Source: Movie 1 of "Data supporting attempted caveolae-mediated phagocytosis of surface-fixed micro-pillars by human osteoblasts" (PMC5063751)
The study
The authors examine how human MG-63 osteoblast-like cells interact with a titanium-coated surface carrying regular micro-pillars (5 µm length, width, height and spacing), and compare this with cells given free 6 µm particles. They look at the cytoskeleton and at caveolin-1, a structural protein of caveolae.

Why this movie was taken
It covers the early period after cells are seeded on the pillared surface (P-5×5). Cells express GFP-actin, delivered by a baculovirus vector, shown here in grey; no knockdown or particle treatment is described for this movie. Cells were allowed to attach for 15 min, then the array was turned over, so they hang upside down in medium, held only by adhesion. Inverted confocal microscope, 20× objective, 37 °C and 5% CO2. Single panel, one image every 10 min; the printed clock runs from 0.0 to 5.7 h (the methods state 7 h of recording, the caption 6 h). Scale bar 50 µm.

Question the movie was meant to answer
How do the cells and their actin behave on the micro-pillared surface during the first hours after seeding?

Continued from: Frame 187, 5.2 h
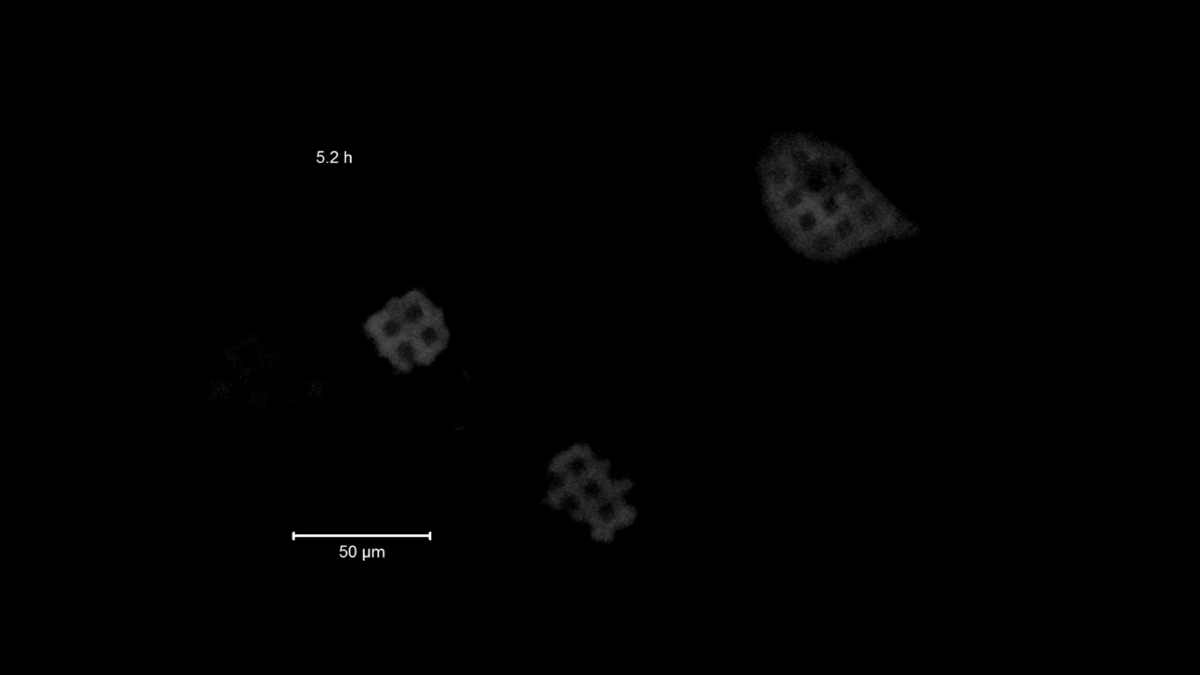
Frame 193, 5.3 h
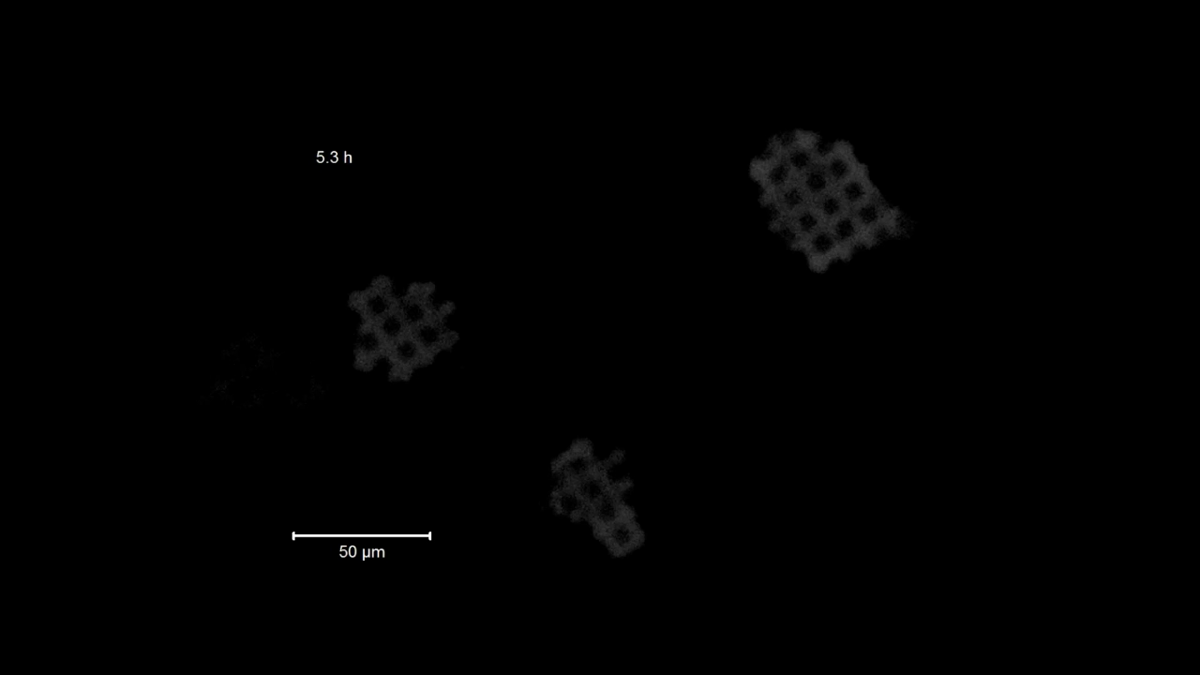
The cells now appear as lattices threaded through the grooves, with lobed edges that end between pillars. All three change in one 10-min step, with sharper, darker pillars that have not moved laterally. Total GFP-actin signal drops by about a fifth in the middle cell and a tenth in the lowest but rises slightly in the largest, so this is not general dimming. Such synchrony in separate cells fits a focus shift deeper into the grooves, perhaps on a slight tilt, better than sudden coordinated spreading, so much of the newly visible area was probably already there.

At this level the middle cell encloses about six pillars rather than four, with a footprint almost half as large again and stubby lobes up to about 6 µm beyond its former outline. The lowest cell has a closed collar around a further pillar at its leading end, where some real advance is possible. The largest cell, smooth-edged until now, is lobed here too: GFP-actin fills the grooves beneath the presumed nuclear zone, so the nucleus may sit above, while the tapered tip almost disappears, as if it bridges higher up.

My compact, two-by-two reading of the middle cell therefore probably described only one optical level. Actin forms a fairly even network, without resolvable stress fibres or distinct rings.

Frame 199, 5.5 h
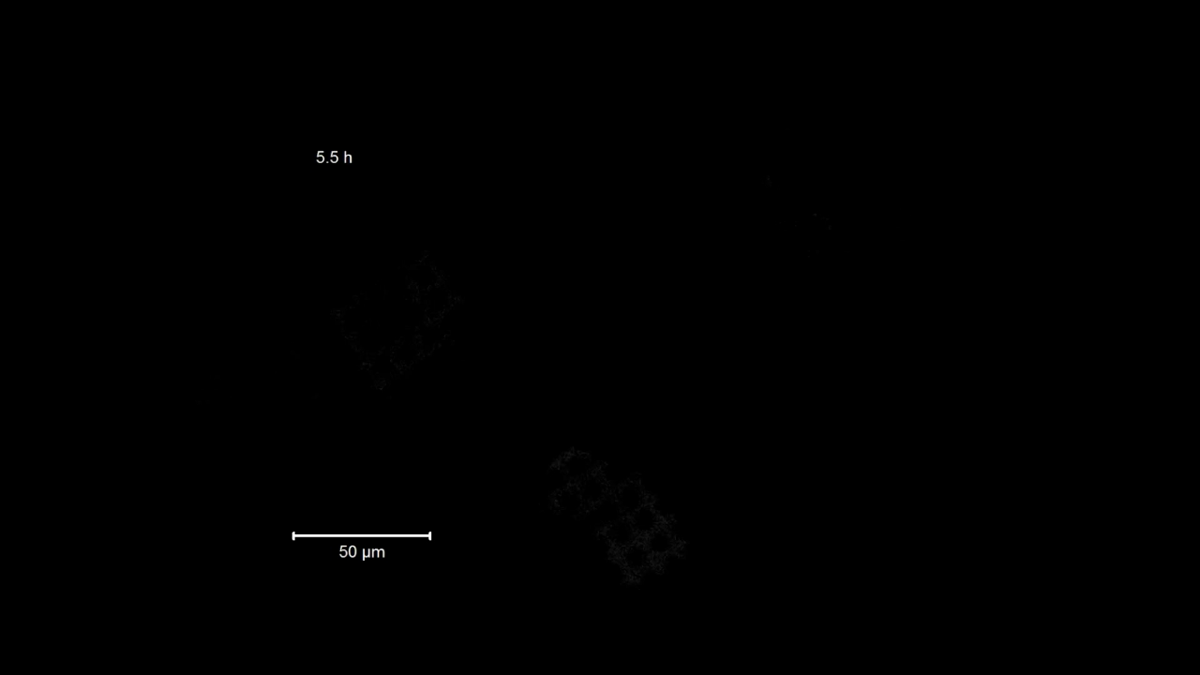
The cells are probably still gripping the pillars, but the optical section now catches only thin slices of them. GFP-actin drops abruptly in all three, but unequally: the largest cell is reduced to a few specks inside its old outline, with under 1% of its previous signal, while the middle keeps roughly 6% and the lowest about a quarter, both as patchy contours. Simultaneous death, actin loss or bleaching would not readily leave such different residues, so a further focus change, perhaps with a slight tilt of the array, is more likely. Detachment of the largest cell cannot be excluded from this frame alone.

The lowest cell retains a lattice whose leading end surrounds a two-by-two block of pillars, reaching roughly 13 µm beyond its 5.3 h outline. The middle cell shows a straighter-sided, largely hollow contour, also extending beyond its former lobes. Both cells probably have wider footprints at this level, though some real advance by the lowest is possible. The residual lattice sits on the same pillar grid, with gaps darker still and outlines wider. That fits a section moving on towards the groove floor; a move out over the cell bodies should instead have hidden the pillars.

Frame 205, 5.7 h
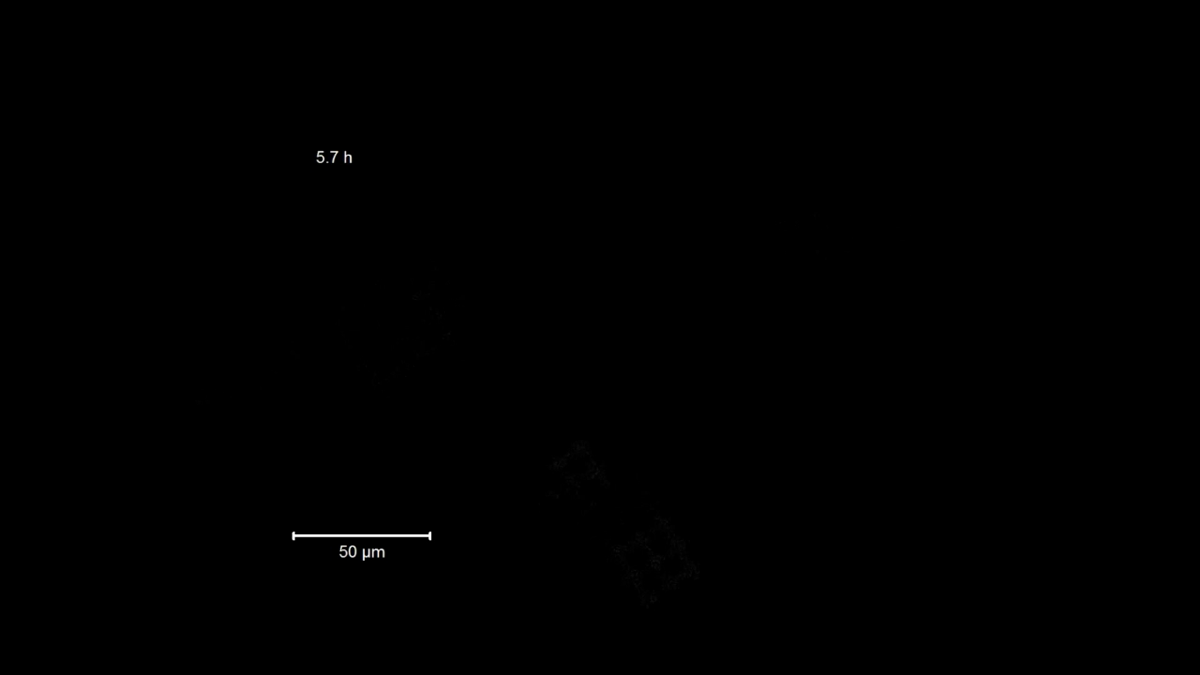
The cells are probably still attached, but too little of them lies in the imaged plane to follow their behaviour. GFP-actin fades further in all three within one 10-min step: the largest cell is almost undetectable, the middle cell leaves only scattered specks along its former outline, and the lowest keeps patches around pillars at its two ends while its centre drops out. The lowest cell's remnants still match the pillar positions, so continued focal drift explains the loss better than detachment or actin disassembly, though neither can be excluded for the largest cell.

The lowest cell's leading end now surrounds pillars one row farther out, about 9 µm beyond its 5.5 h edge, while its other end holds. As at 5.5 h, periphery outlasts centre, so its outer arms probably occupy a different depth from its body. This step is much faster than its earlier creeping, so depth probably contributes, but real elongation cannot be excluded.

The readable record, up to about 5.2 h, shows limited net spreading, roughly a quarter to a third in the largest and lowest cells and none in the middle one, with repeated, reversible extension and wrapping around pillars. Stress fibres and lasting pillar-specific actin rings were never resolved, which at 20× does not prove their absence.

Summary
MG-63 cells spread when actin pushes out protrusions, integrin adhesions hold them and myosin II pulls in unsupported margins. Pillars break up the floor, so cytoplasm enters the grooves and surrounds pillars, a pattern present from 0.0 h. Early bleb-like lobes shrank in the largest cell by 0.7 h, consistent with recovery of its cortex. The cells then diverged. The largest spread into a broad, tapered polygon of about 1,580 µm² by 3.8 h, recoiled to 1,280 µm² by 4.3 h and recovered by 5.2 h. The middle cell grew groove-following arms by 2.3 h, lost them by 3.2 h, trailed a beaded thread by 3.8 h, then compacted around four pillars at 5.2 h in that optical section. The lowest cell opened and re-closed around successive pillars, shifting its body roughly 10–15 µm and lining up with a pillar row by 3.8 h. At 5.3 h a shared change, probably of focus, showed all three as sharp lattices deeper in the grooves; near-total loss of signal from 5.5 h then made behaviour unreadable.

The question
The movie answers partly. It shows clearly that for about five hours the cells travel little, conform to the grid and repeatedly extend, withdraw and close edges around pillars (0.0, 1.5, 3.8, 5.2 h). Net spreading to 5.2 h is modest: about 30% in the largest cell, 25% in the lowest and none in the middle. GFP-actin remains mostly diffuse; the brighter halo at 3.8 h did not persist as a distinct ring, and stress fibres were never resolved. In fixed MG-63 cells on the same pillar geometry at 24 h, stress fibres were also absent, and short filaments concentrated on pillar tops and edges (PMC5448894). Here pillars stay darker than grooves, so that accumulation is not seen, though the section may lie below the tops. At 20×, with GFP reporting monomers and filaments alike, fine filaments or rings could be missed. Later work describes attempted phagocytosis of such pillars (PMC5617863), but without a flat control, depth or membrane marker, three cells cannot show that pillars limit spreading or that these cells attempt engulfment. Frames after 5.2 h mainly show that footprints depend on depth.

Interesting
1. The largest cell's smooth edges cut across the grid by 3.8 h, while the smaller cells keep groove-shaped margins; yet at 5.3 h the largest is lobed between pillars too. It may bridge pillars at one level and fill grooves at another. Moderately sure of the contrast, unsure of its cause; confocal z-stacks with membrane, nuclear and pillar-surface labels would test this.

2. Pillar enclosure is reversible and, in the lowest cell, accompanies stepwise displacement. This could be groove-guided crawling or frustrated, phagocytosis-like wrapping. Confident of reversibility, not mechanism. Faster high-resolution imaging of actin, paxillin and caveolin-1, with Arp2/3 or myosin II inhibition and pillars of different spacing, could separate them.

3. The middle cell's arm beaded by 3.5 h; a remnant stayed put to 4.2 h, then appeared progressively farther out, about 13 µm by 5.2 h. It may be a shed fragment on a hidden tether, or loose debris. Low confidence; a membrane dye, z-stacks and one-minute imaging would show whether continuity persists, and photobleaching whether actin exchanges.

